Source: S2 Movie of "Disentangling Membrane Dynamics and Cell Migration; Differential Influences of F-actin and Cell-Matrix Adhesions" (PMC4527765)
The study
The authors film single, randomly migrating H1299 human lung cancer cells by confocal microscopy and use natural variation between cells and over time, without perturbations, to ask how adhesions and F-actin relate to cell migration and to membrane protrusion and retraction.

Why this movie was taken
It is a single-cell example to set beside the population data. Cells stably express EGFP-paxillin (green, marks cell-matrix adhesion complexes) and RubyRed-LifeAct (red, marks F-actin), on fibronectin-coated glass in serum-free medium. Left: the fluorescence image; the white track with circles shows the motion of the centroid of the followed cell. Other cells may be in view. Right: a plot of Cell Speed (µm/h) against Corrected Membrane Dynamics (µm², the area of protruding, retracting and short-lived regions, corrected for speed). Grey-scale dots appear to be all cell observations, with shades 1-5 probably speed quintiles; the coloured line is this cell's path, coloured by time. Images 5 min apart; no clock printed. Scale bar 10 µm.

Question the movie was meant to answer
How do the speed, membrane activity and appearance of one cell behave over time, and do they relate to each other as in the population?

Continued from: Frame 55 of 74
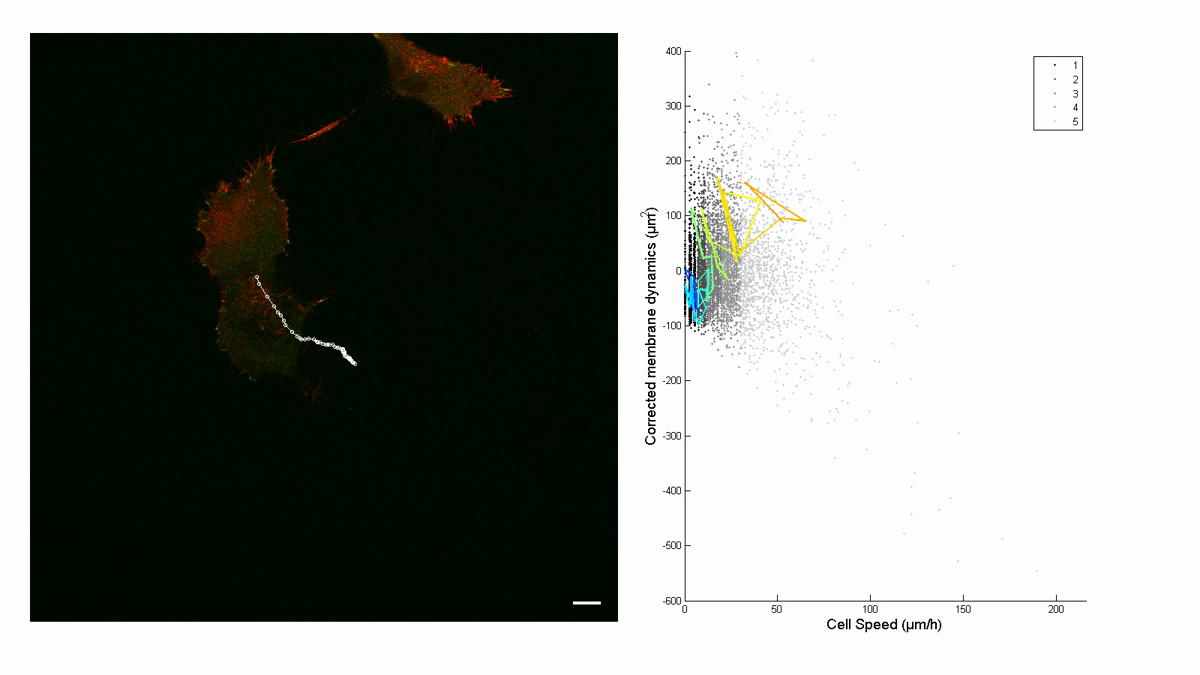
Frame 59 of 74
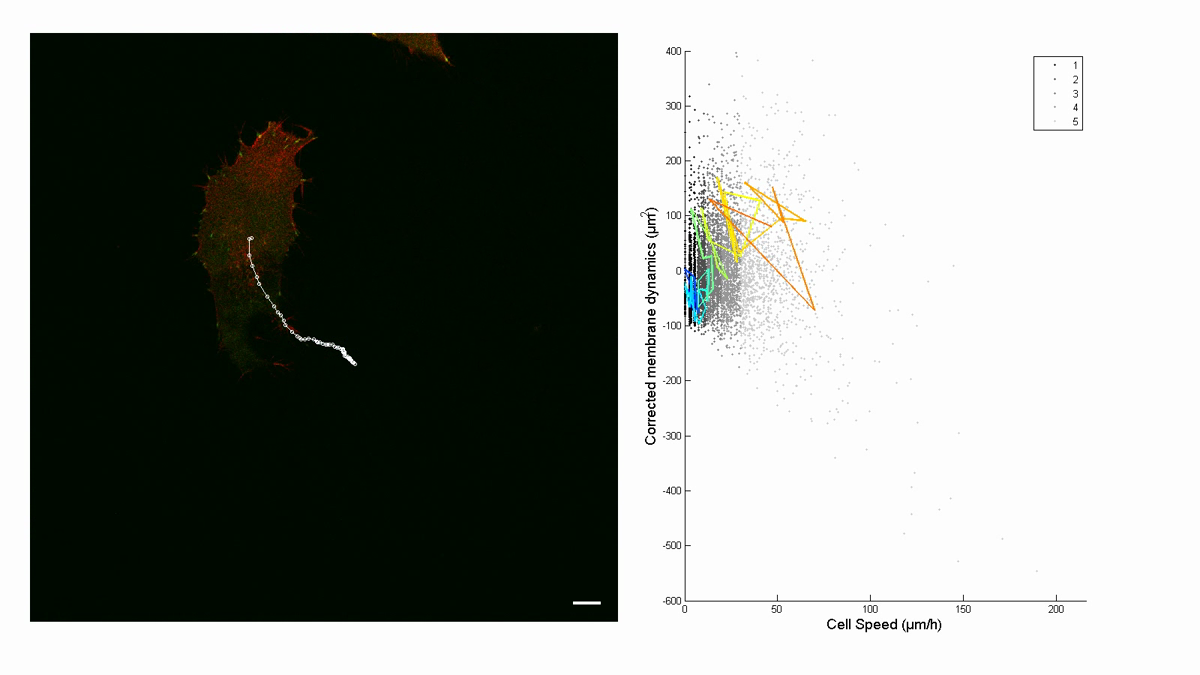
The followed cell couples front advance to rear withdrawal more effectively, but only briefly. LifeAct shifts from one shoulder into the corner facing the neighbour, which advances about 9 µm, broadens and gains bright paxillin adhesions, probably because actin assembly and traction now concentrate there. The paxillin-tipped strand on the trailing flank is lost within 5 minutes. That flank later hollows inward, leaving actin remnants, while the lowest corner stays anchored, so a new tail forms between released membrane and remaining grip.

The centroid moves about 14 µm, then almost stops. Around the largest step, speed reaches 70 µm/h with corrected activity near −70: fast movement with less reshaping than expected, unlike earlier bursts. The path then falls to about 13 µm/h at +130 before returning towards 47 at +80. Excess activity is therefore not required for speed.

The neighbour's stub outlasts the first 5 minutes, when one of its thin actin strands and a leading spike of the followed cell come within about 1 µm, so they may touch. By the next image the stub is gone and the body is leaving the field. The followed cell does not recoil: its front spreads towards the vacated space and its largest step follows, though no causal link is shown.

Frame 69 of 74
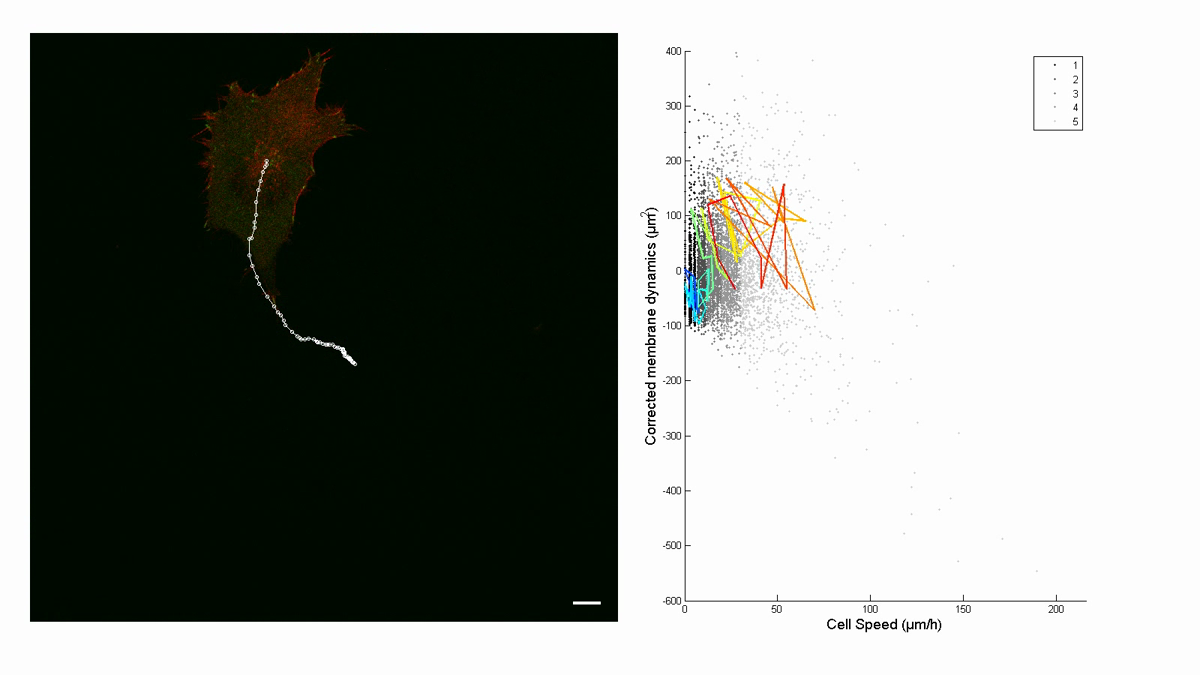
The followed cell now migrates productively, then slows as its front divides. In the first 10-15 minutes a LifeAct- and paxillin-rich point pushes out about 10-15 µm while the anchored lower corner thins to a strand; within another 5-10 minutes that strand lets go, so the rear shortens and rounds up. Over the next 20-25 minutes LifeAct builds at both shoulders, and these widen into spiky, adhesion-bearing corners beside the original point. The rear margin withdraws around one remaining grip, drawing out a new tapered tail. Actin assembly and traction are probably now shared among three sites, so forward pull is divided, while the new tail resists. Two dark, nucleus-sized areas flank the central actin mesh, so the cell may be binucleate, though no nuclear marker shows this.

The centroid covers about 28 µm, with short steps near the end. Corrected activity swings between about −30 and +165: near 55 µm/h it takes both extremes, and at about 12 µm/h it is still near +120. Speed and excess reshaping remain loosely linked.

A LifeAct-rich process from a cell outside the field, perhaps the neighbour, comes within about 4-7 µm of the advancing point and starts to retreat as one shoulder begins to ruffle. Contact might have redirected the front, but none is resolved and the point keeps advancing.

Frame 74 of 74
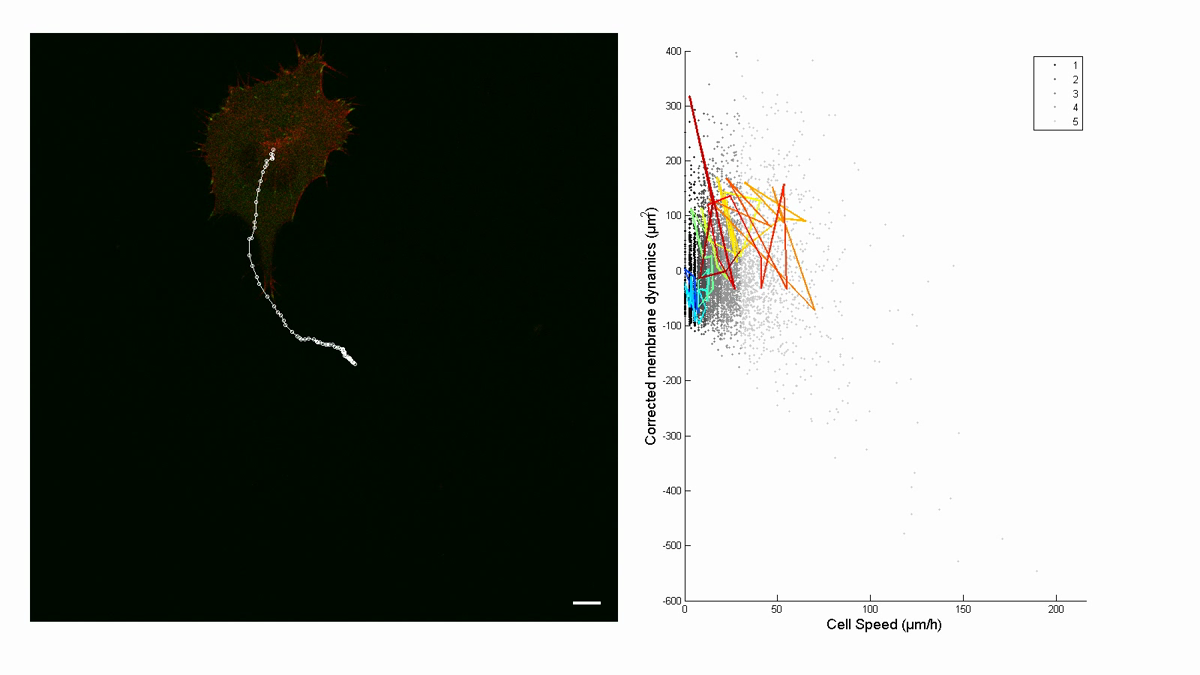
The followed cell almost stops during a burst of actin remodelling, then begins to rebuild one broad front. Within 5 minutes one shoulder swells sideways into a lobe with bright LifeAct ruffles at its rim and in a band across its base, around an actin-poor centre with small paxillin spots. By the next image the ruffles are gone and part of the added membrane has withdrawn, while the spiky, adhesive outer edge stays. This could be a circular ruffle, or a ventral actin wave like those that recruit paxillin in other cells (PMC3206032); either remodels the edge without pushing the body. No neighbour is in view, so contact is an unlikely trigger.

Over the last 10 minutes LifeAct-rich spikes line the opposite shoulder, and the hollow between it and the original point fills by about 3-5 µm, merging them into one margin. The tail narrows around a tip that stays put, so rear release lags again.

The centroid moves 4-5 µm. The path leaps to about +315 at 3 µm/h, this cell's highest corrected activity, then falls to near zero and ends at about 30 µm/h and +35. Edge movement in the images then is no larger than just before, so that peak may overstate the reshaping.

Across the movie, this cell shifts from slow and quiet to faster and more restless, but vigorous edges also occur when it barely moves. Gripping fronts and timely rear release seem to matter too.

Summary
A migrating H1299 cell advances when actin assembly extends an edge, paxillin-containing adhesions hold it, and the rear lets go. For about 2 h the followed cell stayed almost stationary, ringed by small adhesions, at about 5 µm/h with mostly below-average corrected membrane activity. A brief actin-rich protrusion at 70-95 min withdrew without forming a large adhesion.

Between 120 and 210 min one corner became a spiky, adhesion-bearing front and the opposite corner a tail. A second, LifeAct-rich lobe formed by 235 min and gained brighter adhesions by 255 min, turning the cell. The tail collapsed by 265 min, near a speed of 65 µm/h, though losing tail area added to that centroid step. Speed peaked at 70 µm/h at 280-285 min.

From about 310 min the front divided among three corners and a new tail formed. The cell almost stopped at 345-350 min, around a burst of ruffling that produced little forward movement. It was moving again at 20-30 µm/h by the end, as the gap between two corners filled into one margin. Forward grip and rear release probably limited movement at least as much as actin assembly did.

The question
Partly answered. The cell passed from slow and quiet (frames 1-25), through repolarisation with a first restless burst (35-43), to fast, fluctuating movement (46-66), then a slowdown, a brief stall and partial recovery (67-74). Its appearance changed with it, from rounded with distributed adhesions to elongated with a front and tail.

Faster steps came with more total edge change, as displacement alone would produce. After correction for speed the link was weak: across the whole path both tended to be higher later, but from frame 36 on they showed no clear correlation (rank correlation about −0.1). Low speed occurred at about −90 and +315; speeds near 55-70 µm/h occurred from about −70 to +155. This resembles the population's wide scatter, but speed has already been corrected for, so little average trend is expected. The +315 peak is not matched by unusually large edge movement and needs caution. Successive points are not independent, and one cell cannot establish the relationship. Adhesions and F-actin were judged mostly by eye.

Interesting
1. Rear release was slow slip followed by abrupt loss. The tail's paxillin-rich tip slid only about 4 µm in 40 min (frames 35-43) and dimmed by about half while the body pulled away; the tail was then lost within one 5-minute interval (frames 53-54), and the neighbour's tails behaved similarly. Rear grip could gate speed by storing tension. Slip and release are clear; the mechanical cause is moderately likely. Test with traction-force imaging at second-scale intervals, and by cutting tails with a laser.

2. The cell seemed to switch state. Slow, ordered movement at about 15 µm/h came first, then bursts of corrected activity to about +110 at 3-8 µm/h (frames 39 and 44), then sustained faster movement from frame 46. Reshaping might break the balanced anchorage and allow a new polarity. Confidence is low to moderate, since a later, larger burst preceded only modest movement. Test by change-point analysis across many cells, with Rac and Rho biosensors.

3. The second front formed on the side facing the neighbour (frames 43-55). At frame 56 a spike of the followed cell came within about 1 µm of the neighbour's stub, which then vanished; the front did not recoil, and the cell's largest step followed. A process from outside the field later came within about 4-7 µm before the front divided. Guidance by contact or secreted cues is possible; coincidence is equally plausible. Confidence is low. Test whether turns correlate with neighbour position, using isolated and paired cells.

